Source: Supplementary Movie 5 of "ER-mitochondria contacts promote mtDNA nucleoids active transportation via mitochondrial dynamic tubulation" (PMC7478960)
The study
The authors use live-cell super-resolution imaging to ask how nucleoids (packaged mitochondrial DNA) are distributed through the mitochondria of mammalian cells, and whether mitochondrial tubulation and contacts with the endoplasmic reticulum (ER) have a part in it.

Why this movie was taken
To view ER, mitochondria and nucleoids together in one living Cos-7 cell, with no knockdown or drug stated. The cell expresses mCherry-KDEL (ER), TOM20-GFP (mitochondrial outer membrane) and TFAM-HaloTag with a far-red Janelia Fluor ligand (nucleoids). Display colours are not stated; from the frames they appear to be green for ER, blue for mitochondria and red/magenta for nucleoids. Imaged by grazing incidence structured illumination microscopy near the cell base. Left: part of the cell, dashed box, scale bar 5 µm. Right: enlarged view, apparently of the box, scale bar 2 µm. White arrowheads mark a mitochondrial tubulation process; yellow arrowheads mark nucleoid sites. The printed clock runs from 00:00 to 00:05, probably min:s (unit not labelled).

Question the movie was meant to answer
How do the marked mitochondrion and nucleoid behave over time, and where are they relative to the ER?

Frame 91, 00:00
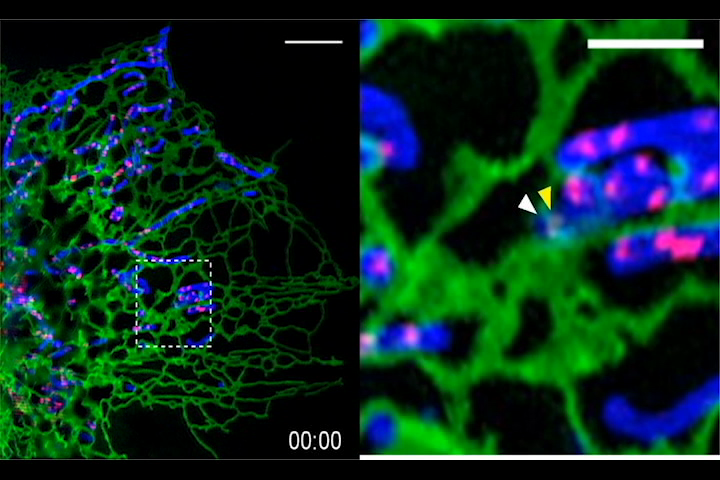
In the thin margin of this Cos-7 cell, three systems share a shallow space: an ER of polygonal tubules that merge into denser, sheet-like patches further in, mitochondria threaded through it, and nucleoids, mtDNA packed by TFAM inside the mitochondrial matrix. Nucleoids cannot leave the mitochondrion, so mtDNA spreads only as the organelle grows, divides, fuses or is pulled out. From other work, kinesin motors can draw thin tubules from mitochondria along microtubules, and ER contacts mark sites of fission and of nucleoids replicating their DNA. The movie asks whether a nucleoid goes with such a tubule, and whether ER lies at the site.

At the start, the marked mitochondrion is a broad body holding several well-separated TFAM foci, as are many of its neighbours. Its inward-facing end narrows into a short, blunt tip with weaker TOM20 signal, perhaps an early tubule, though one frame cannot show that it is extending. A faint TFAM focus already sits in this tip, away from the brighter nucleoids in the body. ER luminal signal overlaps the tip, which borders an ER patch, so an ER–mitochondrion contact is plausible. Overlap at this resolution shows proximity, not tethering, and microtubules and motors are unlabelled.

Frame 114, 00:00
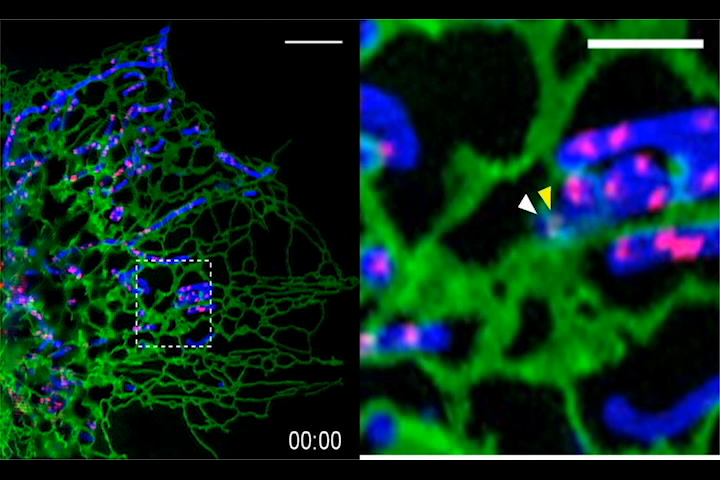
The mitochondrion, its nucleoids and the ER show no visible change: the blunt tip is no longer, its faint TFAM focus has not moved, and even the fine ER tubules at the cell margin are where they were. The clock still reads 00:00, so this is probably one time point held on screen to introduce the arrowheads. In other live-cell work, peripheral ER tubules shift within seconds, so a network this still more likely means no time has passed than that the organelles are stable.

The starting state therefore stands: a nucleoid signal already lies in the narrow tip, next to ER, before any extension has been seen. Whether a motor then pulls that tip out, and whether the nucleoid goes with it or stays behind, remains open.

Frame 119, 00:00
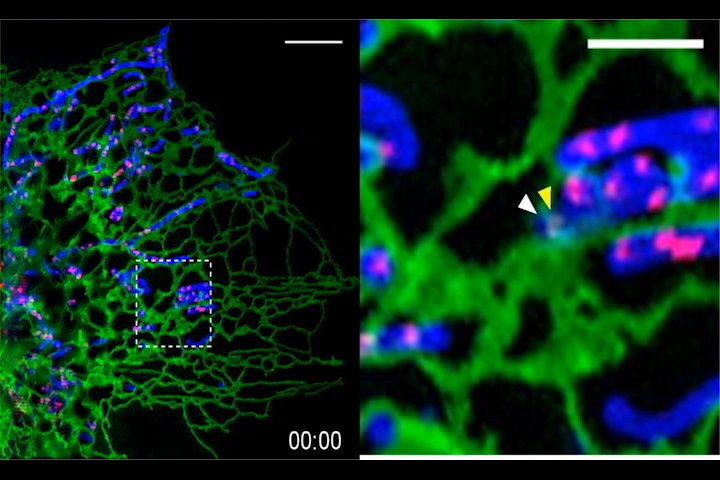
The mitochondrion, its nucleoids and the ER again show no change: the marked tip has not lengthened, its faint TFAM focus sits in the same place beside the ER patch, and the brighter nucleoids in the body keep their spacing. With the clock still at 00:00 and even the thin peripheral ER tubules unmoved, the cell is almost certainly being shown at the same instant, so this stillness says nothing about whether the nucleoid is anchored or the ER contact is stable. No tubule extension or nucleoid movement has yet been seen.

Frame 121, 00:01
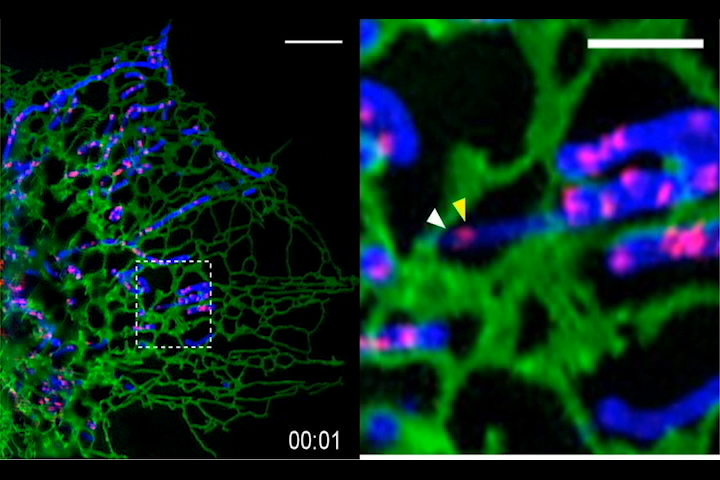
The mitochondrion has sent out a thin tubule from its blunt tip, and the tip nucleoid has apparently gone with it, though it lags. The tip has advanced about 2 µm toward the cell interior and the faint TFAM focus about 1.6 µm, leaving none where it began and placing it about 0.8 µm behind the TOM20-labelled leading end. The brighter nucleoids stay in the body. The tubule remains continuous with that body, and its weaker TOM20 signal fits a narrow process with less membrane.

If the clock is in seconds, this is fast motor-like movement: dynein–dynactin averages about 1.2 µm/s in human cells [PMC13016606]. Pulling along a microtubule is therefore likelier than diffusion, and the inward direction leaves either dynein or kinesin possible. How the pull reaches a nucleoid inside the matrix is not shown.

ER overlaps the tubule's base, where the tip began, and its leading end, but a gap lies beside much of its length. The ER strand at the leading end was already there, so the tip has reached it rather than carried it along. The nucleoid itself overlaps ER much less than before.

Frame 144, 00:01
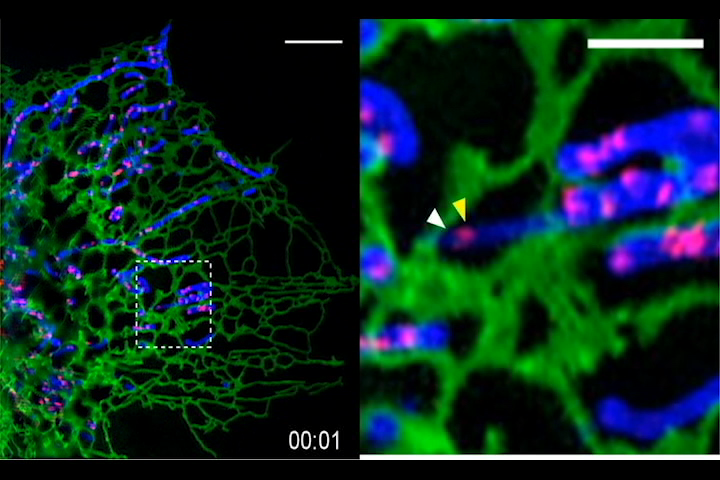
The tubule, its nucleoid and the ER show no visible change. The TFAM focus remains about 0.8 µm behind the tubule's leading end, the thin TOM20-labelled process still joins the broad body, and ER still meets the tip and the base. The clock stays at 00:01 and even the fine peripheral ER tubules have not moved, so this is probably the same time point held on screen. The stillness therefore does not show that the tubule has stalled, or that ER contact has anchored its tip.

The extension has so far been seen only as a before and an after. The nucleoid's place within the outer part of the tubule fits its being carried along, but whether it lagged throughout or fell behind during the pull was not resolved. Whether the tubule will keep growing, retract, divide or fuse with a neighbouring mitochondrion is still open.

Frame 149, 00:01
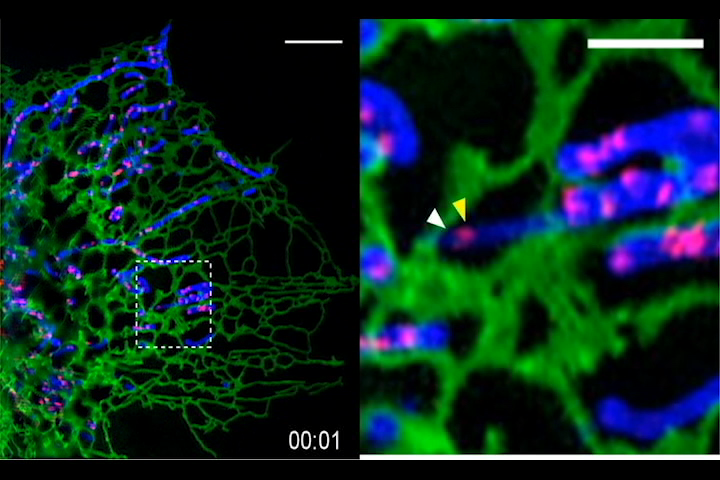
The mitochondrial tubule, its nucleoid and the surrounding ER show no visible change. The single TFAM focus still lies about 0.8 µm behind the tubule's leading end, the weakly TOM20-labelled process still joins the nucleoid-rich body, and ER still meets the tip and base. With the clock at 00:01 and every fine peripheral ER tubule in place, this is almost certainly the same instant still held on screen, so it gives no evidence of a pause in growth or of a stable ER contact.

The earlier reading stands: one nucleoid has apparently travelled with the extending tubule, behind its tip, while the others stayed in the body. Only the next time point can show whether the tip keeps advancing, and whether the nucleoid and ER stay with it.

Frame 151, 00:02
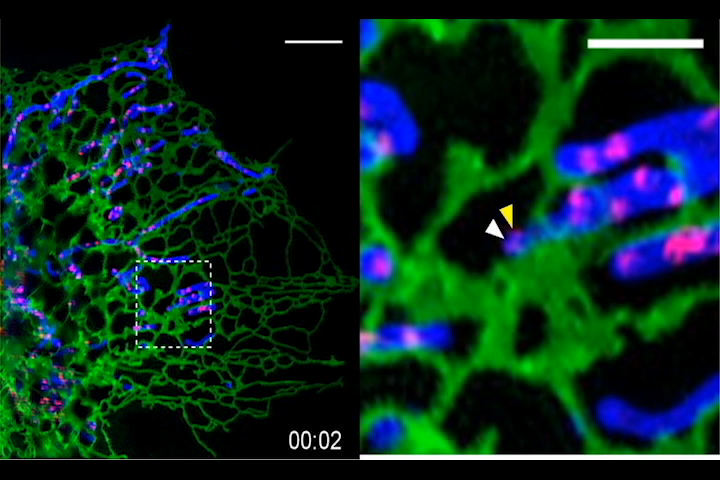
The mitochondrial tubule has pulled back toward its parent body, and its nucleoid has gone with it. The tip has retreated about 1.4 µm, undoing roughly 70% of the extension, but the TFAM focus only about 0.9 µm, so it now sits almost at the end. No TOM20-labelled fragment remains where the tip had been, which argues against fission there. In other COS-7 work, such tubules also either divide or retract into the body [PMC10998583]. The TOM20 signal at the tip is stronger than in the thin tubule, as expected if membrane gathers as it shortens.

The motor probably let go or lost its grip, letting membrane tension draw the tubule in, though an opposing motor could do the same. The leading stretch that had run ahead of the nucleoid has collapsed onto it. The nucleoid is therefore probably not fixed to the very tip; it may be held to inner membrane or swept along with the matrix behind it.

ER at the extended tip did not hold it: the ER strand remains, but that site is now empty of mitochondrion. The tip instead borders the ER patch nearer the body, and ER overlaps the narrow neck behind it.

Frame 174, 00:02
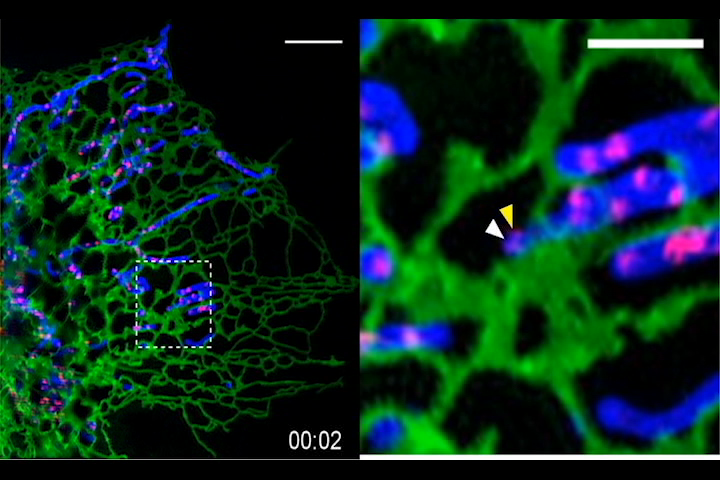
The retracted mitochondrial tubule, its nucleoid and the ER show no visible change. The TFAM focus still sits at the tip, which borders the ER patch, and the narrow, ER-overlapped neck still joins it to the nucleoid-rich body. With the clock at 00:02 and the fine peripheral ER tubules also unmoved, this is almost certainly the same time point held on screen, so it does not show that retraction has stopped or that ER now anchors the tip.

So far, then, the tubule has been sampled three times: short, extended, then partly retracted, with the nucleoid close to the tip when short and about 0.8 µm behind it when extended. That fits a nucleoid carried with the tubule without being fixed to its end, whether by attachment to inner membrane or by being confined in a narrow tube and swept along with its contents. The next time point should show whether the tubule retracts fully or is pulled out again.

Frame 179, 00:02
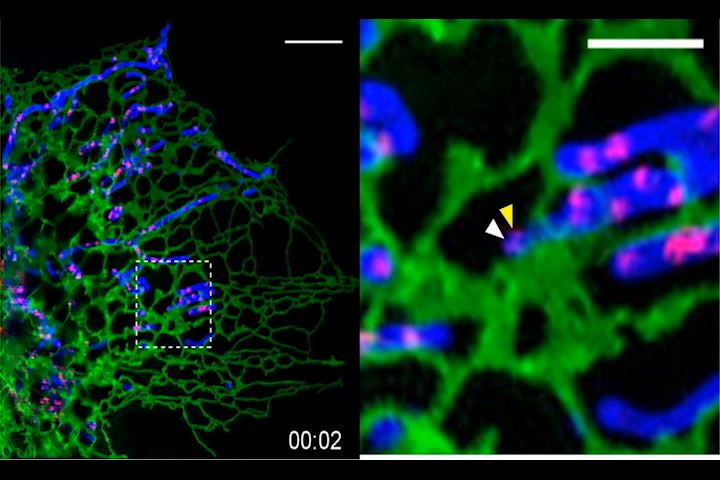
The mitochondrial tubule, its nucleoid and the ER show no visible change. The TFAM focus remains at the partly retracted tip beside the ER patch, the narrow neck still runs back to the nucleoid-rich body, and the brighter nucleoids there keep their spacing. With the clock still at 00:02 and even the fine peripheral ER tubules unmoved, this is almost certainly the same instant held on screen, so it tells us nothing about whether the tip has paused or the ER contact is holding it.

The open question is unchanged: whether the tubule is drawn fully back into its body or pulled out again, and whether the nucleoid keeps its place at the tip.

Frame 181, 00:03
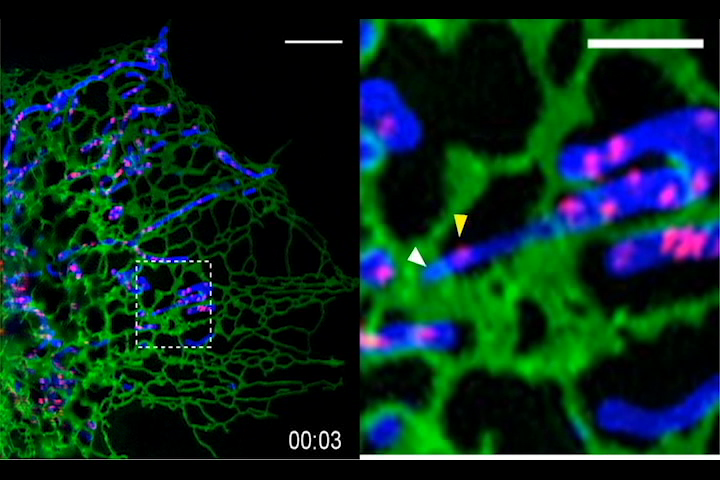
The mitochondrion has been pulled out again: its tip has advanced about 1.5 µm, to about the same length as in the first extension, and a thin TOM20-labelled tubule joins it to the body. It points about 15° away from the first extension, and its tip lies roughly 0.7 µm from the earlier end point. Renewed extension after retraction fits a motor regaining its grip, on a nearby microtubule or on the same one displaced, although neither is labelled.

The nucleoid has moved too, but only about 0.9 µm, so it again trails the tip by roughly 0.8 µm, as in the first extension. The lag reappears when the tubule is stretched and closed when it shortened, which suggests that outer membrane is drawn out ahead of the contents. In other COS-7 cells most tubules contain both membranes, but in about a fifth the outer membrane runs ahead without matrix [PMC10998583]; only the outer membrane is labelled here. The other nucleoids remain in the body, so only one is being redistributed.

ER overlaps the leading tip and the neck near the body, while the nucleoid lies between these overlaps, at most bordering the ER patch. ER therefore follows the tip here more closely than it follows the nucleoid.

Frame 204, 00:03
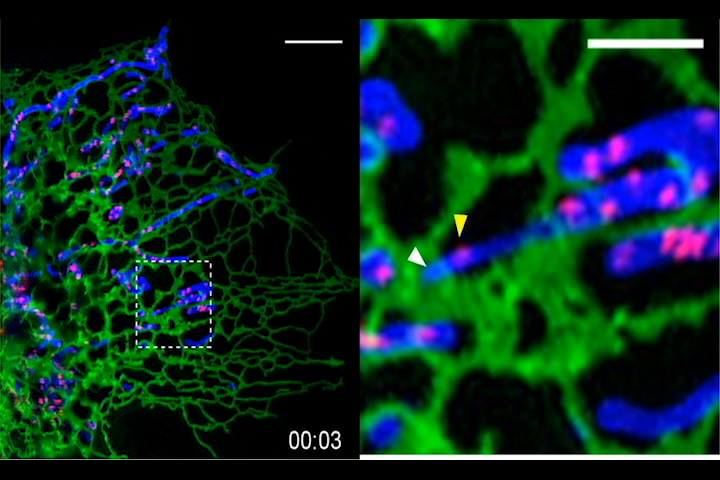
The re-extended mitochondrial tubule, its nucleoid and the ER show no visible change. The TFAM focus still trails the tip by about 0.8 µm, the thin TOM20-labelled process remains continuous with the nucleoid-rich body, and ER still overlaps the leading tip and the neck. With the clock at 00:03 and the fine peripheral ER tubules also unmoved, this is almost certainly the same time point held on screen, so it does not show that the motor has stalled or that ER is now holding the tip.

A similar gap between nucleoid and tip has now been seen in two extensions, each at a single time point. If it persists or widens, the nucleoid is probably held, or lagging, in the tubule behind the tip; if it closes while the tubule stays out, the nucleoid was only briefly left behind by a fast pull. The next time point should also show whether the ER-overlapped tip stays out this time, unlike after the first extension.

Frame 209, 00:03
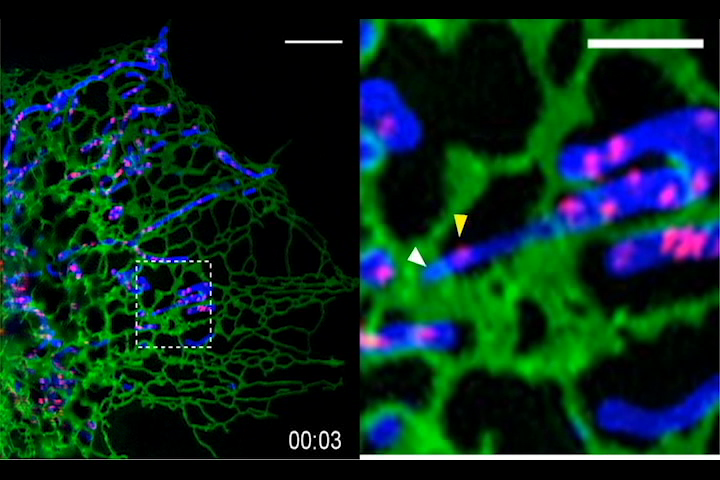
The mitochondrial tubule, its nucleoid and the ER show no visible change. The TFAM focus still trails the ER-overlapped tip by about 0.8 µm, and the thin TOM20-labelled process still runs back without a break to the nucleoid-rich body. With the clock at 00:03 and even the fine peripheral ER tubules unmoved, this is almost certainly the same instant still held on screen, so it cannot show that the tip is being held by ER or that the nucleoid has settled behind it.

The open questions are unchanged: whether the tip stays out this time, and whether the gap between nucleoid and tip persists, widens or closes.

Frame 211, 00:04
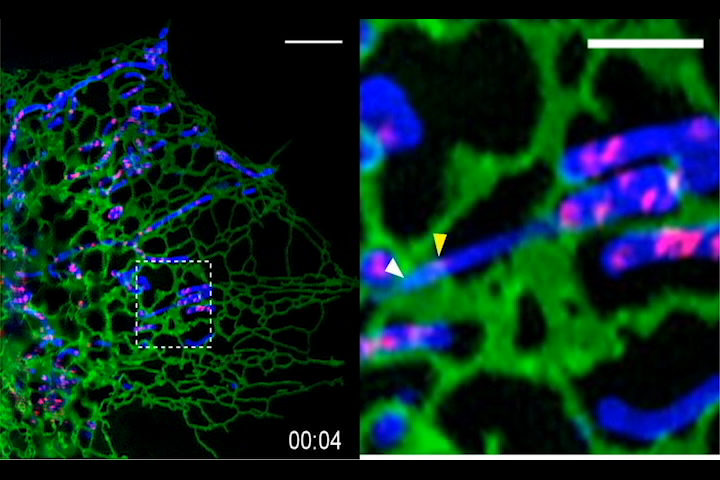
The mitochondrial tubule stays out this time and grows further inward. Its bright, arrowed front has advanced about 0.4 µm, and a fainter TOM20-labelled continuation, overlapped by ER, reaches about 0.6 µm beyond it, just beneath a neighbouring mitochondrion. The front's slower gain could reflect a brief pause or more resistance from stretched membrane, but one step cannot tell.

The nucleoid has advanced about the same distance, so it still trails the bright front by roughly 0.8 µm. That persistent gap favours a nucleoid held to, or carried with, membrane and matrix behind the tip. Its TFAM focus is fainter, probably through a small change in depth or bleaching rather than loss of mtDNA. ER now overlaps both nucleoid and tip, whereas the nucleoid lay between overlaps before.

The parent body's contents shift toward the tubule too: its outer TFAM foci move roughly 0.3 to 0.5 µm, and the outermost now lies at the bend joining the body to the adjoining mitochondrion. TOM20 signal drops beyond this bend without reaching background. ER crosses there, but already did at every earlier time point, so contents sliding round the bend is at least as likely as ER-associated fission.

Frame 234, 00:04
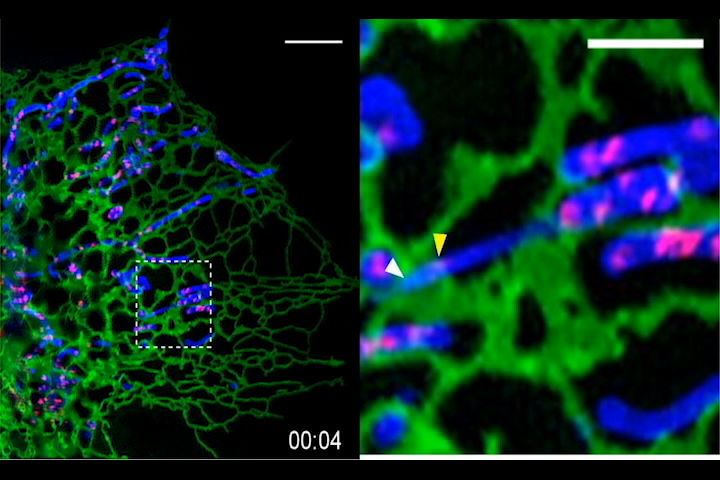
The mitochondrial tubule, its nucleoid and the ER show no visible change. The faint TFAM focus still trails the bright front by about 0.8 µm, ER still overlaps both, and the TOM20-labelled process still runs back to the nucleoid-rich body. With the clock at 00:04 and the fine peripheral ER tubules unmoved, this is almost certainly the same time point held on screen, so it does not show that ER is holding the tip or that the nucleoid has settled there.

The held view does show that the leading end lies very close to another mitochondrion, which carries its own TFAM focus. If the two fused, the tubule could link their matrices and bring its nucleoid into a shared network, but proximity alone is not fusion, and no mixing of their contents has been seen. The next time point should show whether the tubule stays beside this neighbour, and whether the drop in TOM20 signal at the parent body's other end persists.

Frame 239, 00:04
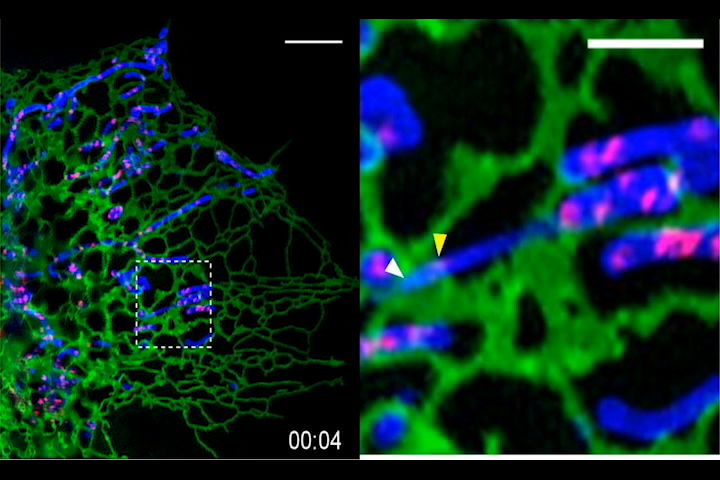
The mitochondrial tubule, its nucleoid and the ER show no visible change. The faint TFAM focus still trails the arrowed front, and both overlap ER, while the leading end stays close to the neighbouring mitochondrion. With the clock at 00:04 and the fine peripheral ER tubules unmoved, this is almost certainly the same instant held on screen. It is therefore no evidence that the tip has docked on its neighbour or that ER is holding it.

The TOM20 signal is weakest where the tubule meets its nucleoid-rich body, and ER overlaps that neck. This could be simply the narrowest, most stretched part of the tubule, or an ER-associated constriction; a cut there would leave the nucleoid in a separate daughter mitochondrion. No break is visible, so the next time point should show whether the neck, the tip's position and the gap behind it persist.

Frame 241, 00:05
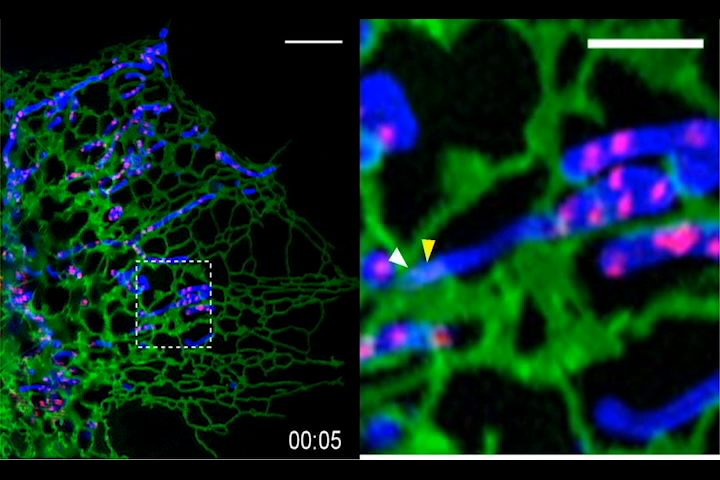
The mitochondrial tubule's bright front holds its extended position for the first time, and its nucleoid partly catches up. The faint TFAM focus moves about 0.2 µm forward and narrows the gap from roughly 0.8 to 0.5 µm. The nucleoid can therefore shift relative to the front without the tubule retracting, so it is probably carried or loosely held rather than fixed at a set distance. ER still overlaps both, which is consistent with ER stabilising the tip but does not prove it. The fainter continuation beyond the front has gone, so the thinnest leading part may have pulled back or left the imaged layer; no fusion to the neighbour is seen.

The neck has not been cut: TOM20 signal is stronger where the tubule meets the body, and the thinnest stretch now lies further along, away from ER. This weakens my suggestion of ER-associated constriction there and fits membrane flowing into the tubule. TFAM signal from the body's nearest nucleoid now stretches to the ER-overlapped neck, perhaps a second nucleoid being drawn that way. At the body's other end, TOM20 signal across the bend has largely recovered, which weakens the case for fission.

Just below, another mitochondrion's TFAM foci have shifted outward, one reaching its weakly TOM20-labelled end, so nucleoid movement is not unique to this tubule.

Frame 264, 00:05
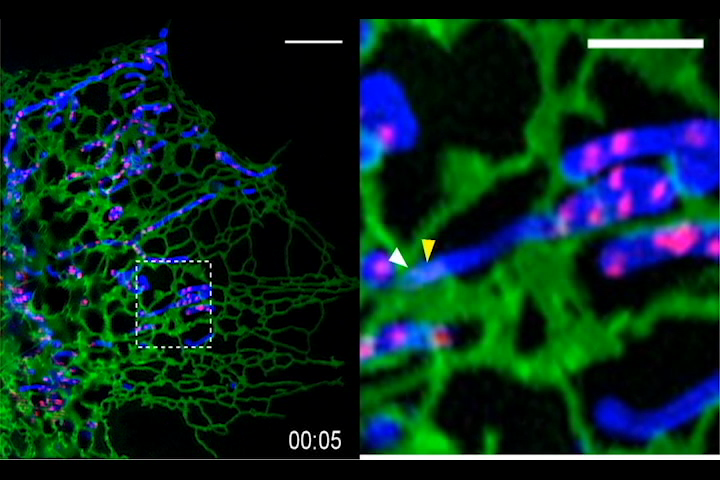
The mitochondrial tubule, its nucleoid and the ER show no visible change: the faint TFAM focus still sits about half a micrometre behind the tubule's front, both overlap ER, and the TOM20-labelled process runs unbroken to the nucleoid-rich body. With the clock at 00:05 and even the fine peripheral ER tubules unmoved, this is almost certainly the same instant still held on screen, so it adds nothing to the case that the tip has settled or that ER is stabilising it.

The evidence for a hold therefore remains the single step from 00:04 to 00:05. Over the sampled times, one nucleoid has followed a tubule out, back and out again while the others stayed in the body, the nearest now stretched toward the neck. That fits tubulation redistributing mtDNA within a continuous mitochondrion, but whether the nucleoid will be passed on by fission or by fusion with the neighbour remains unseen.

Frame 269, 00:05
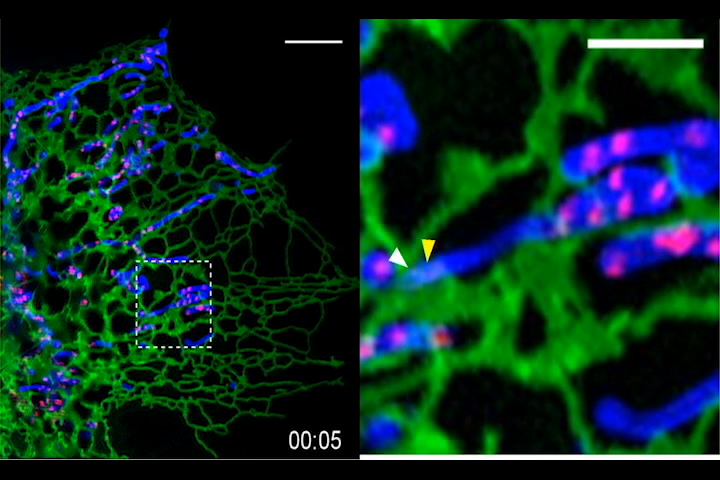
The mitochondrial tubule, its nucleoid and the ER show no visible change: the faint TFAM focus still sits about half a micrometre behind the tubule's front where both overlap ER, and the TOM20-labelled process still joins the nucleoid-rich body. With the clock at 00:05 and every fine peripheral ER tubule in place, this is almost certainly the same instant still held on screen, so it is no further evidence that the tip has settled or that ER is holding it.

One caution applies to my summary of the nucleoid going out, back and out again. The TFAM focus was seen only at separate time points, so its identity from one to the next is inferred. That inference is reasonable, since each time point shows a single focus in the outer part of the tubule and none left behind along its length, but the journey itself was not followed. Fission and fusion with the neighbour both remain unseen.

